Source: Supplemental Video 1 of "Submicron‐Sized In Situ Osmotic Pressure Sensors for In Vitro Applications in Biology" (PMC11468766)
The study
The authors make liposomes loaded with two FRET dyes (ATTO 488 and ATTO 542), whose FRET ratio is meant to report the osmotic pressure outside the liposome, and test them in cell cultures.

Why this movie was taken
It is the bright-field view of a medium-changing experiment; companion movies show the donor, FRET, FRET ratio and osmotic pressure images. Living murine MC3T3-E1 pre-osteoblasts, cultured for 24 h on a glass-bottomed dish, are imaged on a confocal microscope in the transmission channel (561 nm laser, 10×/0.3 NA water immersion objective). It is a single greyscale panel with no fluorescent marker shown. During filming the liquid is removed and replaced several times, using MEM α with 10% artificial serum (Panexin) or the same medium with 0.3% NaCl added, each with or without sensor liposomes (125 µg/mL). Images are 21 s apart, for about 24 min. There is no printed clock or scale bar.

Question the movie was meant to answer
What do the cells and the field of view look like while the medium around them is changed?

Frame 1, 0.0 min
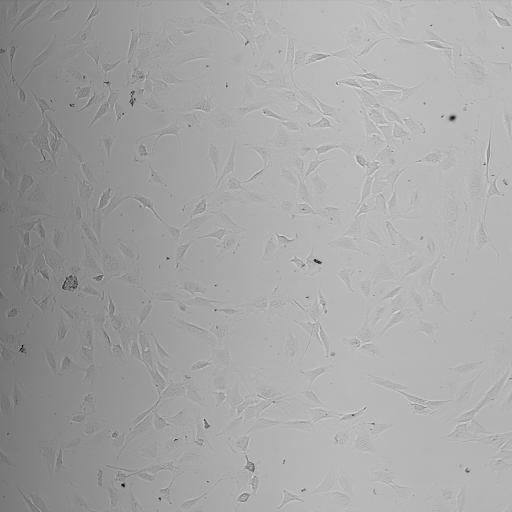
The pre-osteoblasts are attached and spread as a living, sub-confluent layer. MC3T3-E1 cells are mouse precursors of bone-forming cells. In adherent cells like these, integrin-based adhesions grip the surface while actin and myosin hold the body under tension, giving the spindles, polygons and long tapering processes seen here. Many cells touch neighbours in loose chains and clusters, with bare glass between them. Most are so thin and transparent that only their edges and thicker centres refract enough light to show, which fits flat, well-adhered cells after 24 h of culture. The few compact, dark bodies are probably dead cells or debris.

The experiment will swap the medium around these cells. Adding 0.3% NaCl supplies about 50 mM extra salt, raising osmolarity by roughly 100 mOsm/L. Water crosses the plasma membrane within seconds to minutes, so the cells should lose volume; many mammalian cells then recover part of it by importing ions through transporters such as NKCC1 and NHE1. Anchored cells may thin without changing outline, which this view would barely register. The liposomes, being submicron, cannot be resolved individually here, so this movie mainly tests whether the cells stay attached and keep their shape. Nothing yet suggests osmotic stress.

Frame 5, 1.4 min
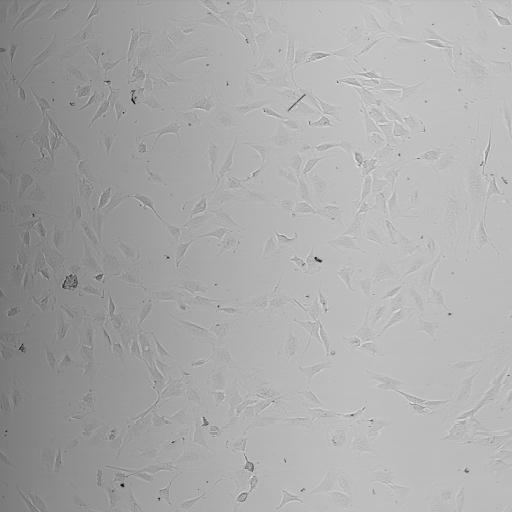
The pre-osteoblasts hold their attachments while the liquid above them moves, probably during the first medium change. Between 1.1 and 1.4 min a loose dark clump lying on bare glass is swept away, and a straight, fibre-like fragment and several small particles appear elsewhere. Over the same step, almost all spread cells keep their positions, outlines and neighbours. Their many integrin adhesions probably resist a brief drag that easily carries unattached material. One slender spindle cell near the edge now leans, as if flow had tugged a weakly anchored process, though a contraction of its own could look similar.

The lost clump had already changed shape and sharpness, fitting settling or tumbling debris, which supports the earlier reading for that body; other dark bodies stay put and may be stuck or still attached. No general rounding or retraction is visible, so there is no sign of osmotic stress yet, though thinning would be hard to see. Crawling over 1.4 min would be too small to show here.

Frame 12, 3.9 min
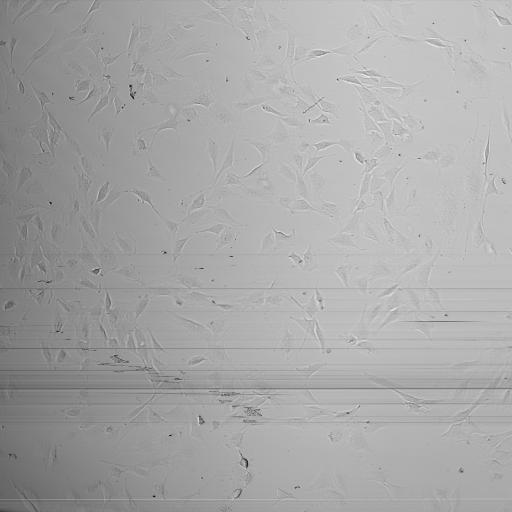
The pre-osteoblasts stay anchored as new medium sweeps over them, most likely the first saltier one. The authors' phase list has the starting medium removed from about 1.1 min and medium with 0.3% NaCl added from about 3.5 min. The companion donor movie fits this: from 1.4 min it shows interference fringes, as a thin residual film would give, and its signal falls in the rows scanned last here, as expected if the dish is refilling. At 3.9 min a large granular clump and a compact black body have left the places they held for minutes, and dark fragments lie strewn across later-scanned rows. These may be the clump recorded repeatedly as it was carried along. The horizontal bands come from liquid moving during the line scan and are not a cell response.

Neighbouring spindle and polygonal cells keep their positions and contacts, including the slender cell that had seemed to lean. Their adhesions probably resist this flow, as flat cells experience little drag. The earlier idea that the remaining dark bodies were attached fails for these two, which were probably loose debris or dead-cell aggregates. Over about 2.5 min of thin liquid the layer showed no rounding or creasing. Bands and altered contrast would hide modest volume loss in this frame.

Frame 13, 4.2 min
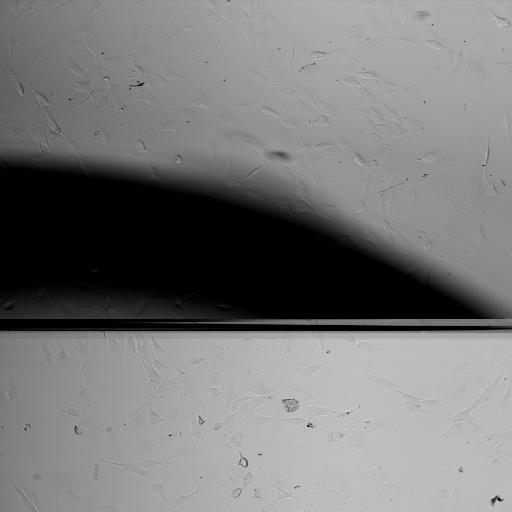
The pre-osteoblasts appear to keep their grip while an air-liquid boundary, most likely a meniscus or bubble edge, passes over them during the addition of saltier medium. The curved black zone is probably light refracted away by that boundary, not cell loss: cells remain faintly visible in its dim margins. It ends abruptly partway through the line scan, so the liquid shifted within this one image.

In the rows scanned after that, spindle and polygonal cells keep their places and contacts. A moving interface can pull harder on cells than flow alone, through surface tension, if it touches them; whether this one did is not shown, and cells under the black zone cannot be judged. The companion donor movie has lost the interference fringes of the earlier thin film, which fits a refilled dish. Loose material moves again: the granular clump now lies intact farther along, supporting the idea that its earlier streaks were one body in transit, and the straight fibre has left its place. The flatter, relief-like look of cells above the boundary probably reflects tilted light, so it says nothing about their volume.

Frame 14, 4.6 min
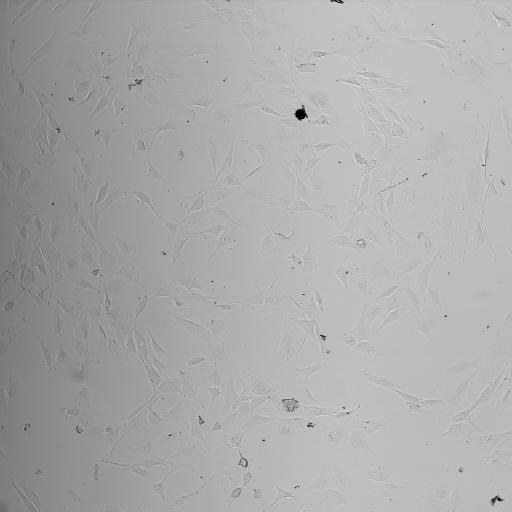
The pre-osteoblasts that lay beneath the dark boundary are still attached and spread, so the passing liquid edge did not strip the layer. With even light restored, spindle and polygonal cells again fill this region, with long processes and neighbour contacts intact. This resolves the earlier uncertainty: the black zone was an optical effect of the liquid surface, and the relief-like look has vanished with it, as expected for tilted light. Integrin adhesions and cortical tension were probably enough to hold these flat cells while the liquid edge passed.

Unanchored material behaves differently. A compact, opaque body now lies among cells where none was seen 21 s earlier; it may be the blurred dark object that was drifting nearby, now settled. The granular clump stays put, suggesting that flow near the glass has eased.

By the authors' phase list these cells now sit in medium with 0.3% NaCl. Less than a minute into that exposure, cells visible in both frames keep their outlines, with no general rounding, creasing or retraction. Water has probably begun to leave them, but thinning without retraction would not show here.

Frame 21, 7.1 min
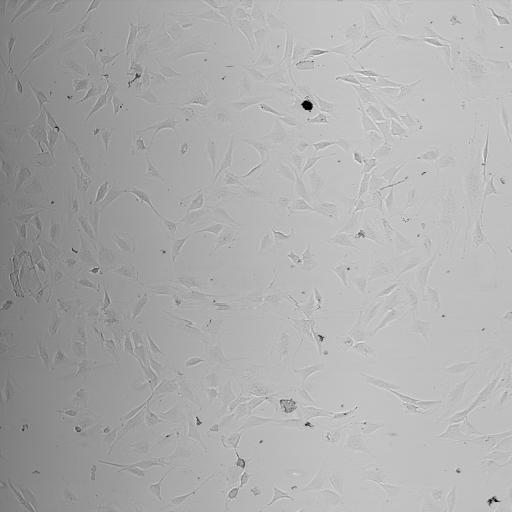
The pre-osteoblasts spend a quiet spell in the saltier medium without visibly shrinking. From 4.6 to 6.7 min their angular spindles, long processes and contacts match those seen before the salt, with no creasing, rounding or widening gaps. An extra 100 mOsm/L should draw out water, so the cells probably thinned beneath pinned outlines, which this view cannot measure.

Cell edges sharpen across the field over these minutes. Concentrated cytoplasm would raise their contrast, but the faint background in the companion donor movie, where no sensor is yet present, climbs along almost the same curve. A slow return of focus or optical alignment after refilling is therefore the likelier cause.

Between 6.7 and 7.1 min the liquid is disturbed again, when the authors' list begins removing the saltier medium. The compact black body, motionless since 4.6 min, shifts between its neighbouring cells, so it was only resting there. Dark fragments near one edge disappear in the same step. An angular, thread-like outline lying over cells there since 4.6 min spreads into a larger loop, so it is probably a loose film or fibre. The spread cells around it hold their places.

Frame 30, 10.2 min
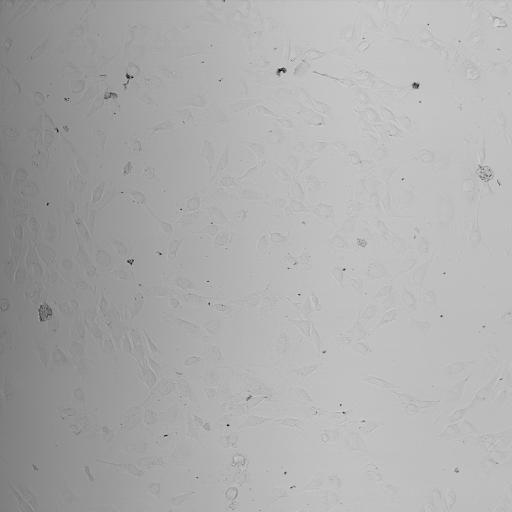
The pre-osteoblasts swell and round up when the saltier medium is replaced. Through 9.2 min, in the thin liquid left after removal, they keep their angular spindles. Sensor fluorescence floods the companion movies partway through the 9.5 min scan, matching the authors' addition of medium without extra salt. By 9.9 min the whole layer is pale, and many bodies that were narrow or pointed are oval, while still in place and often still joined by thin processes.

Water entering by osmosis would do this within seconds to a minute, plumping cells between adhesions that hold them and diluting the cytoplasm, which lowers its contrast. The bodies look rounder even than in the starting medium, so ions taken up during the salt exposure, or an accidentally dilute sensor medium, may add to the effect; both are guesses. A focus shift during refilling probably contributes to the pallor, since transparent cells lose contrast near true focus while absorbing debris stays sharp, as here. No widespread lysis or detachment is evident.

Loose material moves by 7.4 min and again by 9.9 min, when the long-stationary granular clump has left its place and similar ones lie at both sides of the field. It was probably only resting there.

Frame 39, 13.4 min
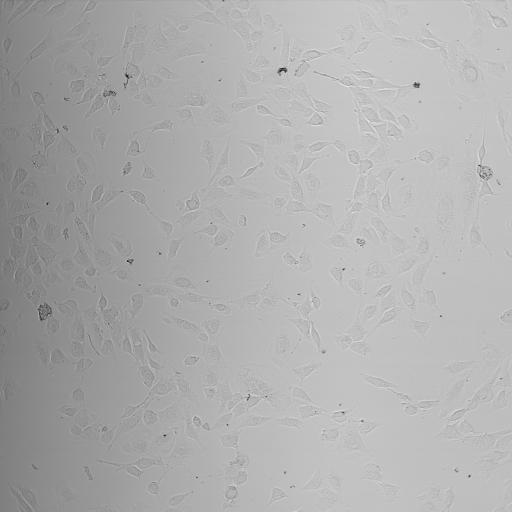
The pre-osteoblasts come back into clear view attached and joined, but rounder than before the last medium change, so the pallor was neither detachment nor lysis. Spindle bodies stay visibly broader, the pointed end cell of an arched chain stays blunt, and a teardrop-shaped cell stays oval, while thin processes still link neighbours. This supports swelling after the salt was removed.

Edges regain contrast progressively until about 12.4 min, then nearly level off. Regulatory volume decrease, in which swollen cells expel ions and water, could raise contrast, but the bodies do not visibly slim as they sharpen. The sensor fluorescence in the companion movie rises along nearly the same curve, and many tiny dark specks fade meanwhile. Refocusing after the liquid change therefore probably explains most of the sharpening. It does not explain the rounder shape, which persists as focus settles. Any volume decrease is too small or too slow to see here.

The granular clumps stay put. One loose particle glides steadily past anchored cells from 12.0 to 13.4 min, suggesting gentle residual flow, while another comes to rest among cells by 12.4 min.

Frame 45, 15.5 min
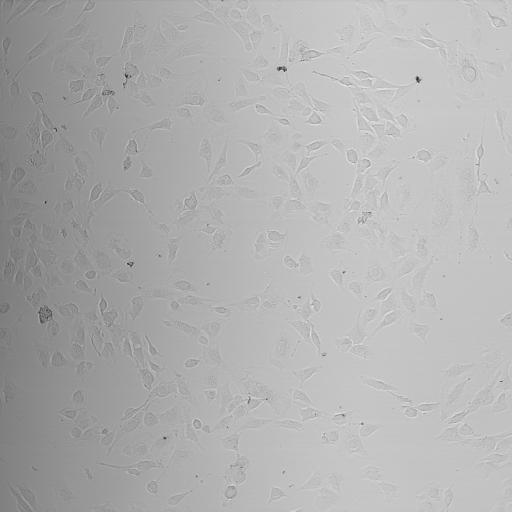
The pre-osteoblasts stay anchored as the liquid goes from gentle drift to renewed disturbance, when the authors' list begins removing the first sensor medium. From 13.8 to 14.8 min a blurred body glides past above the layer, sharpening and slowing as it goes. It was probably sinking toward the glass while the flow weakened.

By 15.2 min a small clump leaves its place. By 15.5 min the large granular clump on a spindle cell is gone too, and an irregular aggregate lies on cells elsewhere. The uncovered spindle cell and its triangular neighbour keep their shape and a thin connecting process, so that clump was resting on them. One compact dark body only pivots and shifts slightly at the end of its process, perhaps because it is tethered. An oval body beside another dark body also seems displaced; it could be a weakly attached cell or debris.

The cells keep the smooth, rounded bodies they gained after the salt was removed, with no further rounding or retraction. Any regulatory loss of volume over these minutes is therefore too small to see here.

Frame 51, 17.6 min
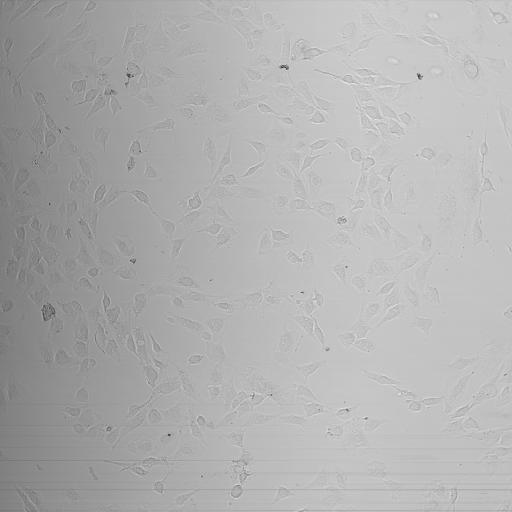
The pre-osteoblasts stay anchored and smooth while the first sensor medium is taken off, and saltier sensor medium begins to arrive at the end. Cells and stuck dark bodies shift slightly together during this handling, clearly around 16.6 min, so the dish or stage was probably nudged; cells crawling independently would not all move alike.

Loose bodies move relative to the cells. A dark one passes near the lower clusters at 15.9 and 16.2 min and is no longer evident at 16.6 min. The irregular aggregate that landed on cells by 15.5 min stays until 16.2 min, then moves to a neighbouring spot by 16.6 min, and the cells it uncovers remain spread. Pale, blurred ovals that change places between 17.3 and 17.6 min are probably suspended bodies above focus, such as detached cells or microbubbles.

About two minutes with the medium drawn off have not creased the rounded cells or widened their gaps. In the rows scanned last at 17.6 min, new bands appear just as the companion sensor movies switch to a higher FRET signal and a lower donor signal, matching the authors' addition of sensor medium with 0.3% NaCl. Cells in those rows have not yet changed shape.

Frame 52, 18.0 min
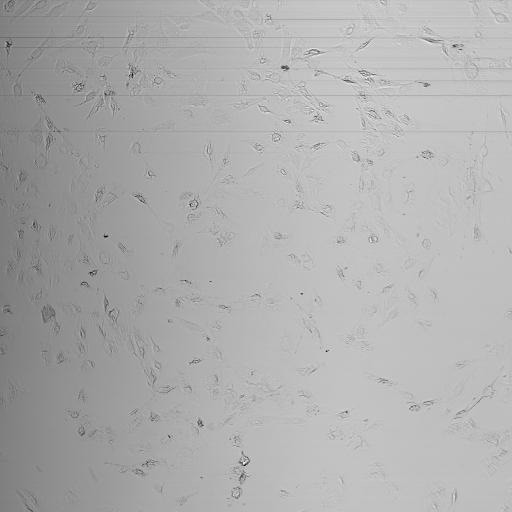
The pre-osteoblasts crease within about 21 s of meeting the second salt increase, the clearest osmotic response so far. Many smooth, rounded or polygonal bodies become narrow, dark and crumpled in the middle, while their thin margins and processes fade. Most bodies remain near their earlier sites, so the layer has not washed off.

The order of events points to water loss. The companion sensors switched to their saltier reading at the end of the previous scan, before the cells changed. Here the cells in the first-scanned rows still look mostly smooth, and those scanned slightly later are creased. Fast water efflux would shrink the cell body and leave excess membrane folded over its cortex. Drying under a thin film now looks unlikely, because the drained cells stayed smooth for about two minutes and creased as liquid returned. Refocusing probably helps fade the margins. The first salt addition, at about 3.9 min, gave no such creasing; these cells started rounder, and this medium also carries liposomes, so salt alone is not proven to be the cause.

The irregular aggregate among the cells has gone from its place, and new ring-like bodies nearby could be rounded cells or arrivals. The response is patchy, with some cells far more creased than neighbours.

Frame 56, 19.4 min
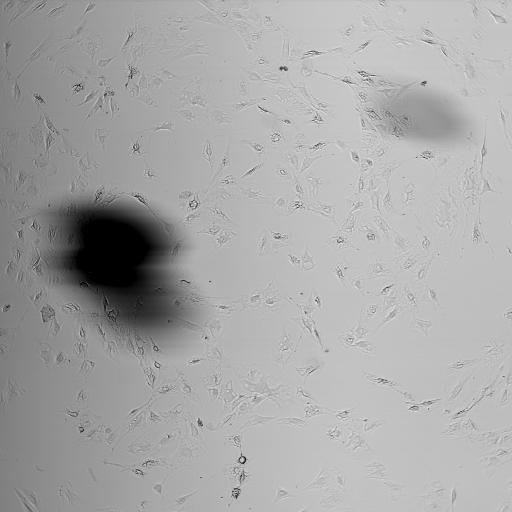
The pre-osteoblasts are still attached, and their thin edges and processes become visible again, mostly between 18.0 and 18.7 min. The earlier fading of margins was therefore not lasting retraction. A focus change probably contributed to both the loss and the return, as sensor fluorescence in the companion movie climbs over the same minute, much as it did after the previous refill.

The cell centres do not follow. Many keep their wrinkled texture to 19.4 min, and some oval or faint bodies turn dark and creased by 18.4 min. A crumpled body held by spread margins fits water loss in the saltier medium, with adhesions pinning the outline while the central cortex folds. The dish now holds liquid and the sensors keep their saltier reading, so ongoing drying is unlikely; focus could still exaggerate the folds. One angular body in the lower chain becomes a smooth ring by 18.4 min, perhaps a dying or weakly attached cell rounding up.

Blurred shadows appear from 18.7 min and change place each frame. They probably come from bubbles, droplets or a pipette above the layer, since cells show through their dim margins. Cells under the darkest shadow cannot be judged.

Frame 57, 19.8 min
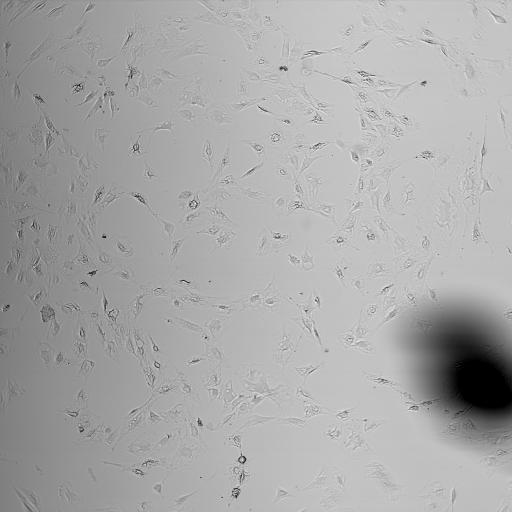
The pre-osteoblasts uncovered as the dark shadow leaves one side of the layer are still attached and spread, so whatever cast it did not strip them away. A spindle cell there again shows its long process reaching a neighbour, and nearby clusters have creased centres much like those of cells that were never shaded. This supports a bubble, droplet or pipette well above the layer. A similar shadow now covers cells on the opposite side, where those in its dim margin keep their places; cells under its core cannot be judged.

Cell centres stay wrinkled, with no clear recovery in this 21 s step. About two minutes after the saltier medium arrived, that is expected: in another adherent cell type, hypertonic shrinkage ran for about two minutes before slower recovery began [PMC10579240]. Focus could still exaggerate the folds. The smooth ring in the lower chain remains in place, so that rounded body is still held, though its viability is unknown.

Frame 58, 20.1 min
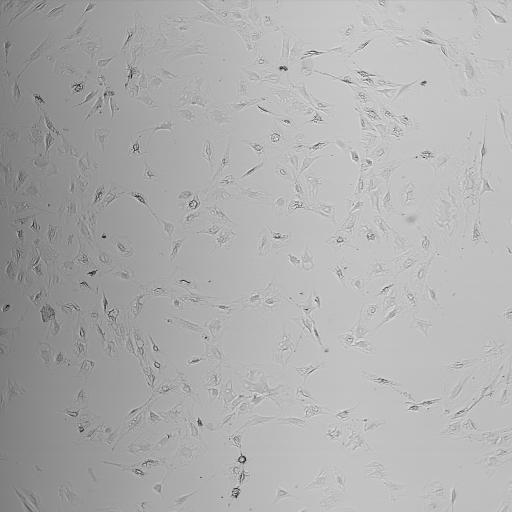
The pre-osteoblasts that lay under the last dark shadow are still attached and spread, so the object above them neither tore them off nor visibly deformed them. Spindle cells there again form a long chain joined by thin processes, and a star-shaped cell and a tight cluster keep the places they held in the shadow's dim margin. The shadow vanished within 21 s, as expected for a bubble, droplet or pipette leaving the light path.

Cell centres remain creased elsewhere, while some newly uncovered cells look creased and others smooth. The shadow therefore did not cause the creasing, and the response is still patchy. A uniform osmotic change could give that if cells differ in thickness, adhesion or how much they had swollen beforehand. The companion sensor signal is fairly even across the field, which makes a patchy salt supply a less likely reason.

A blurred body now hangs over bare glass where none was seen before, probably suspended debris. The rounded cell in the lower chain stays put. No volume recovery is detectable yet.

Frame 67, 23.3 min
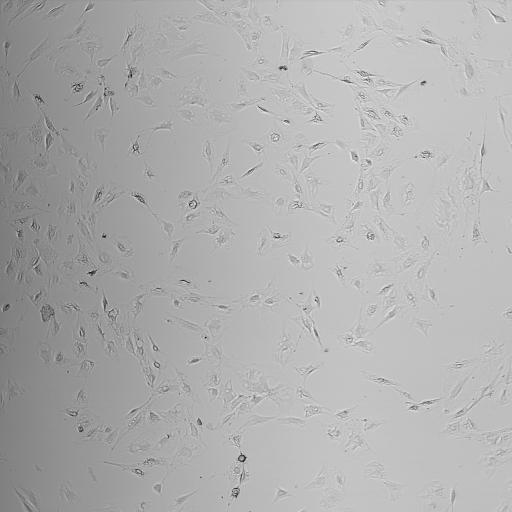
The pre-osteoblasts settle into a steady state: over these three minutes, spindle and polygonal cells keep their outlines, processes and contacts, and no cell visibly detaches or newly rounds up. The liquid calms too. The blurred body seen over bare glass at 20.1 min drifts past anchored cells, mostly more slowly after its first step, and is gone by about 22.2 min. It never sharpens, so it was probably carried above the layer by weakening residual flow.

Many cell centres remain creased more than five minutes after the change at 18.0 min. The companion sensors also hold their saltier reading, so the cells are still under the salt load and have not been tested for reversal. Sustained water loss with adhesions holding the margins fits best, although lasting injury or a stable focus offset could add to the look. In one adherent cell type most lost volume returned within about ten minutes of a hypertonic shock, while earlier work found no recovery in fully adherent stem cells [PMC10579240]. Any regulatory volume increase here is slow or too small to see. The rounded cell in the lower chain stays attached; that does not prove it, or the creased cells, alive.

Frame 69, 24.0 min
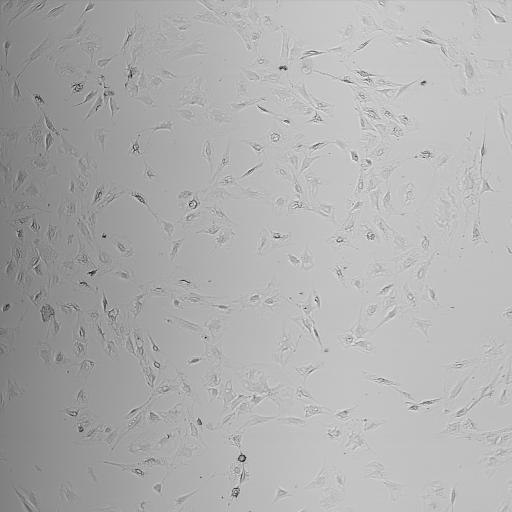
The pre-osteoblasts show no visible change over the last 40 s: spindle, star-shaped and polygonal cells keep their outlines, processes and contacts, many centres stay creased, and the rounded cell in the lower chain remains held. The only clear difference is a small particle on bare glass near a cell, which darkens stepwise while barely moving. Since neighbouring cells keep their contrast, it is probably debris settling or turning, not a cell response.

The creasing has therefore lasted about six minutes without visible recovery, and the companion sensors report the saltier state throughout. Sustained water loss with adhesions pinning the margins fits best; injury, a liposome effect or some focus offset cannot be excluded. Across the movie, most cells withstand repeated liquid changes without detaching, while loose debris is carried away. Their shape follows the last two exchanges: smooth and rounder after salt was withdrawn, creased after it returned. Bright-field alone cannot measure their volume or viability, and the first salt exposure, which left no visible creasing, shows that the response is not the same each time.

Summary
MC3T3-E1 pre-osteoblasts hold to the glass through adhesions, with actin-myosin tension shaping their spindles and polygons. When osmolarity changes, water should cross their membranes within seconds to minutes, while adhesions pin the margins. The authors' phase list and the companion sensor movies date the media: salt without sensors from about 3.9 min, sensor medium without extra salt from 9.5 min, and sensor medium with salt from 17.6 min, with removal before each. Most cells kept their places and contacts throughout, including as an air-liquid boundary passed at 4.2 min; loose debris was carried away.

The first salt exposure left cell outlines unchanged. When the salt was withdrawn, cells turned pale and visibly rounder by 9.9 min; contrast returned by about 12.4 min, probably through focus, but the rounder shape stayed. When salt returned, many bodies creased by 18.0 min, within about 21 s of the sensor change, and stayed creased to 24.0 min. Water entry and then water loss fit best; the cause is inferred.

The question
The movie answers the question. It shows clearly that most cells stay attached and spread (compare 0.0, 4.6, 15.5 and 24.0 min), while the field is briefly disturbed by streaks, drifting debris, an air-liquid boundary (4.2 min) and shadows (18.7–19.8 min). It also shows cells changing appearance: angular before 9.5 min, smooth and rounder from 9.9 to 17.6 min, creased from 18.0 min. Bright-field alone does not show why, but the last two changes follow medium additions that the companion sensors register. Drying is an unlikely cause of the creasing, because drained cells stayed smooth and creased only as liquid returned. Focus drifts after each refill, and bright-field measures neither volume nor viability. The liposomes are too small to resolve, so any effect of them on the cells cannot be separated from that of salt.

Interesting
1. Cell centres crease while margins stay spread, within about 21 s of the sensor change, and remain creased for about six minutes. Adhesions may pin the outline while the body loses water, with little regulatory volume recovery. Confidence is high that the change is cellular, moderate that it is osmotic. Test: confocal stacks of membrane-labelled cells with focus lock, comparing salt with equal-osmolarity sugar and an isotonic swap, then returning to normal medium.

2. The same nominal salt addition caused no visible creasing at 3.9–6.7 min but strong creasing at 18.0 min. Prior swelling, ion changes from the first exposure, or the liposomes could explain this. Confidence is high in the difference, low in its cause. Test: give salt with and without liposomes, as a first or second exposure, and measure real osmolarity each time.

3. Cells became rounder after salt was withdrawn, apparently beyond their starting shape, and did not visibly slim over about eight minutes. Ion uptake during the salt exposure, or an unintentionally dilute sensor medium, could cause overshoot. Confidence is moderate in the rounding, low in the cause. Test: measure volume by dye exclusion, with and without bumetanide to block NKCC1 during the salt step.

